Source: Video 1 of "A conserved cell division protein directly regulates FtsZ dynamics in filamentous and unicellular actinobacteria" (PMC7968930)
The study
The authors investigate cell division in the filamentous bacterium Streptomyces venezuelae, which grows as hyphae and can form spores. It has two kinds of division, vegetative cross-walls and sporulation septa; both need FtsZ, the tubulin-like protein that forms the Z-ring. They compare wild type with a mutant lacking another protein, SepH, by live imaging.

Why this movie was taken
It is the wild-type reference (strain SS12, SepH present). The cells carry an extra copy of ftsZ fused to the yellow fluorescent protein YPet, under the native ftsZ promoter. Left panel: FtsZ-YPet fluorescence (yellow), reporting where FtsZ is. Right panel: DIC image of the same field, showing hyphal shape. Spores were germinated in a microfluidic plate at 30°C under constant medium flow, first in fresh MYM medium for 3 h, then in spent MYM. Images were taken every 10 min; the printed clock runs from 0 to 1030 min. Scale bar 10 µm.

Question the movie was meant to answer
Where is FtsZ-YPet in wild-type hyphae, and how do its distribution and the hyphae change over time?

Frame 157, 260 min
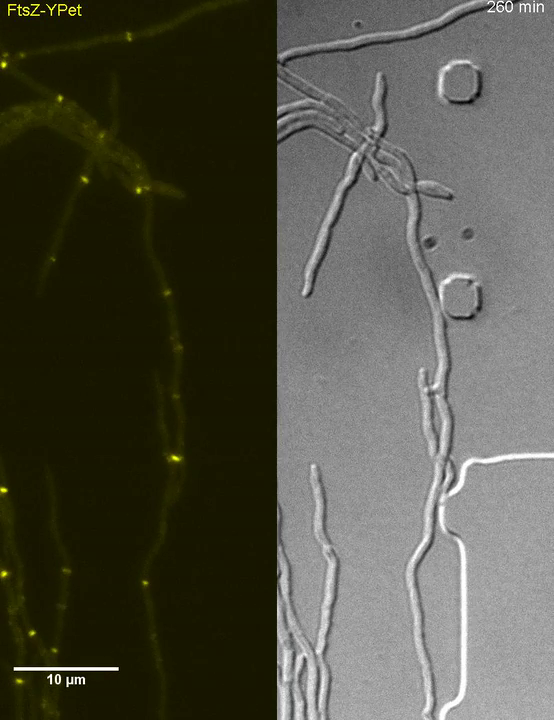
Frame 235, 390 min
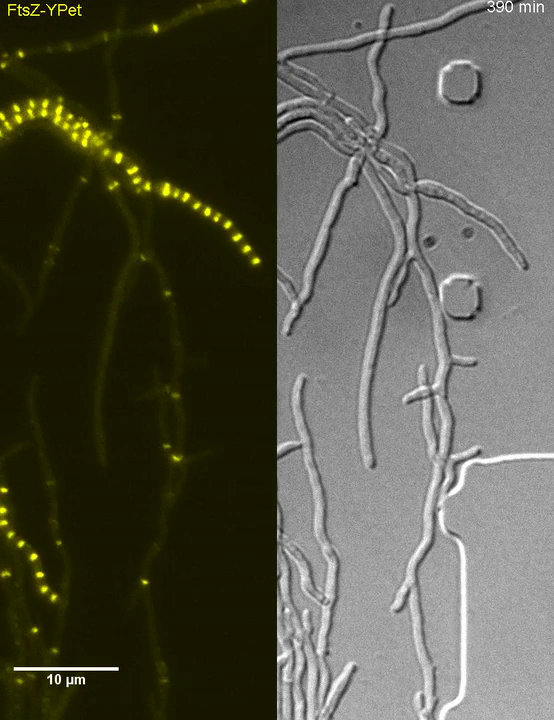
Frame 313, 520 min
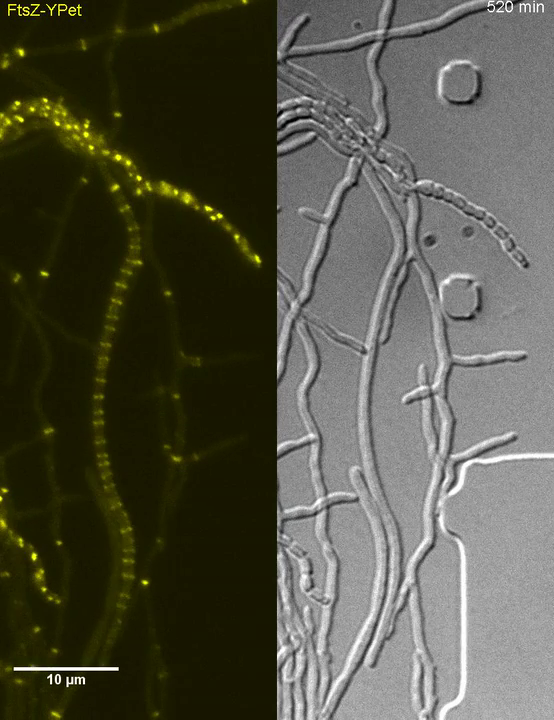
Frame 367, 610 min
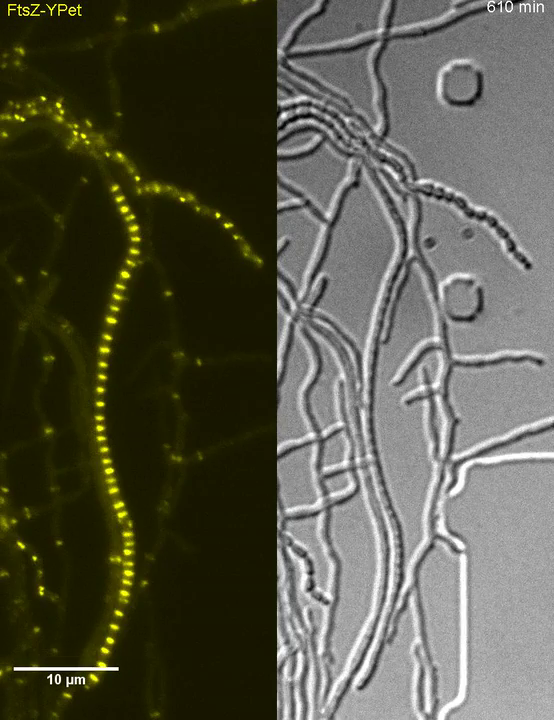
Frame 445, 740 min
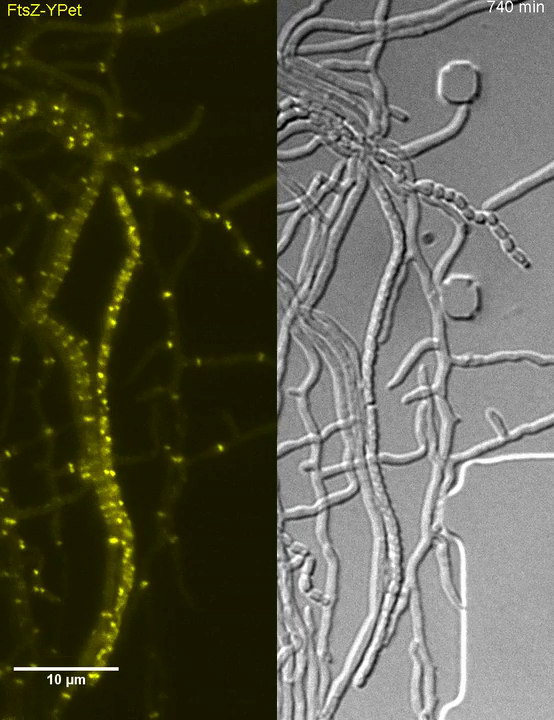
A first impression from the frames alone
Future sporogenic hyphae grow almost free of cross-wall rings before their ladders appear. Seen: the long hypha extends more than 20 µm from about 260 to 430 min with only diffuse FtsZ-YPet along its free length; its first bright band appears near its base at about 440 min. The free stretch past the bend, the upper-pillar branch and its companion also go from ring-free haze straight to a ladder. The original filament, by contrast, acquired isolated rings within about 50 min of tip passage, with gaps of 10-16 µm, and the thin branches carry sparse foci. Inference: commitment may be made when the hypha is born, or cross-wall assembly may be suppressed, well before FtsZ rises. Ringlessness could then be an earlier predictor of fate than haze brightness or width. The alternative is that these hyphae are simply younger and switch before a vegetative ring would have formed.

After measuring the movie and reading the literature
Ring-free spore-forming hyphae: no proven early signal
Bacterial filaments that will turn into spore chains grow with almost no division rings beforehand, but there are too few of them to show that this is more than their age would give, and they are already brighter than ordinary filaments just behind the growing tip.

Streptomyces hyphae divide in two ways: scattered vegetative cross-walls, or a ladder of septa that makes spores. The first reader saw that hyphae destined for ladders grow almost without rings, and proposed that fate, or a block on cross-walls, is set before FtsZ rises. The proper test, ring rate against age in many hyphae with a fate reporter, cannot be run on this movie. What follows rests on six ladder-forming hyphae.

The appearance is largely real. Five of six had no clear persistent ring before their ladder. The sixth, the long hypha, made a persistent ring near its base at 370-380 min, well before the 440 min band the reader called the first; that band is transient and sits at a crossing. A basal ring also bounds the compartment in the authors' wild-type kymographs.

Does this exceed what age predicts? Not demonstrably. Vegetative rings rarely appear within an hour of tip passage; listed delays were 50-170 min, with one at 220. Three of the six made ladders at mean ages below about 90 min, too young to be informative. Vegetative rates predict 1.8-3.5 rings over all six; 1-2 were seen. One vegetative filament had a 50 µm tip without a strong ring.

Some measurements point the other way. A hypha entering from the right had only transient foci for about 280 min, longer than any vegetative delay listed. If the basal ring is counted as a boundary, none against 1.8-3.5 expected has probability 0.03-0.16. Mild suppression therefore remains possible.

Ringlessness is not the earlier sign. In six of six, diffuse signal just behind the tip was about 16-28 grey levels, against about 6-12 in four of four vegetative hyphae. One early point at the long hypha's crowded base was low, and hyphae after 600 min lack a clock-matched vegetative number. Two early hyphae were also wider. These are contrast-adjusted 8-bit data; cause and commitment time are untested.

Other movies are mixed. The wild-type source series shows a mostly clean compartment, but with passing bands. In the ΔsepH movie a twig goes from ring-free to ladder, while an older arm with a ring and moving bands also makes one.

The paper says ladders form in the tip compartment; its bulk FtsZ blots do not address single hyphae. PMC4852455 measured extension, haze and ladder in 35 hyphae, and PMC8748795 shows what happens without cross-walls. The sequence is known. What remains is an early brightness difference in one movie.

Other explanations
Cross-wall assembly suppressed in future sporogenic hyphae: about 20%. For: R free of stable rings for about 280 min; P(0)=0.03-0.16 without the basal ring. Against: counts with the basal ring fit vegetative rates; L makes a ring while growing; the result turns on how that one ring is classed.
Missed rings (focus, display scaling, overlap): about 5%; the same detector finds rings in neighbouring hyphae, but brighter haze could hide weak foci.
Other, including compartment growth state without any cross-wall control: about 10%.
Commitment soon after emergence, seen as haze and width, is compatible with the best explanation and with suppression. L, S2 had FWHM 0.97, 1.06 µm at age 10-40 min against 0.77-0.87, so thickness alone probably does not give twofold haze (inference).
Medium switch: unlikely trigger; it came at 3 h, and imaging began about 8 h after germination.

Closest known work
PMC4852455 (opened): S. venezuelae ftsZ-ypet, 35 hyphae. Sporogenic branches extend 299±61 min to 36±13 µm, diffuse FtsZ rises 42±7 min before growth stops, rings appear at growth cessation. Same: long growth, haze, ladder; similar length to L. Differs: the passages read do not compare cross-wall rings between fates or haze with vegetative branches at emergence. Left as new: only the early haze difference, in 6 hyphae of one movie.
PMC8748795 (opened): WT ladders form in the tip compartment after growth stops; sepX mutants without cross-walls make ladders throughout the mycelium. No age-matched ring count in the passages read.
PMC4990651 (not opened, abstract opening only): occasional cross-walls in vegetative S. coelicolor.

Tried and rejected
Kymographs on 8 paths, then 4 late ones; ring detection at three thresholds with age-specific Poisson expectation; haze and width by age and behind the tip. Rejected: first band at 440 min; a uniform 50 min vegetative delay; ringlessness preceding haze; ring-free length as predictor. Corrected in this version: the pillar's age (mean 72 min, not under 60). Late measurements that went against my first reading: R about 280 min ring-free, and a borderline zero-ring probability. Poisson independence, pooling and by-eye onsets are assumptions. Upper original-filament segment left out (overlapped by a ladder); Video 2 path D discarded because it missed its hypha.

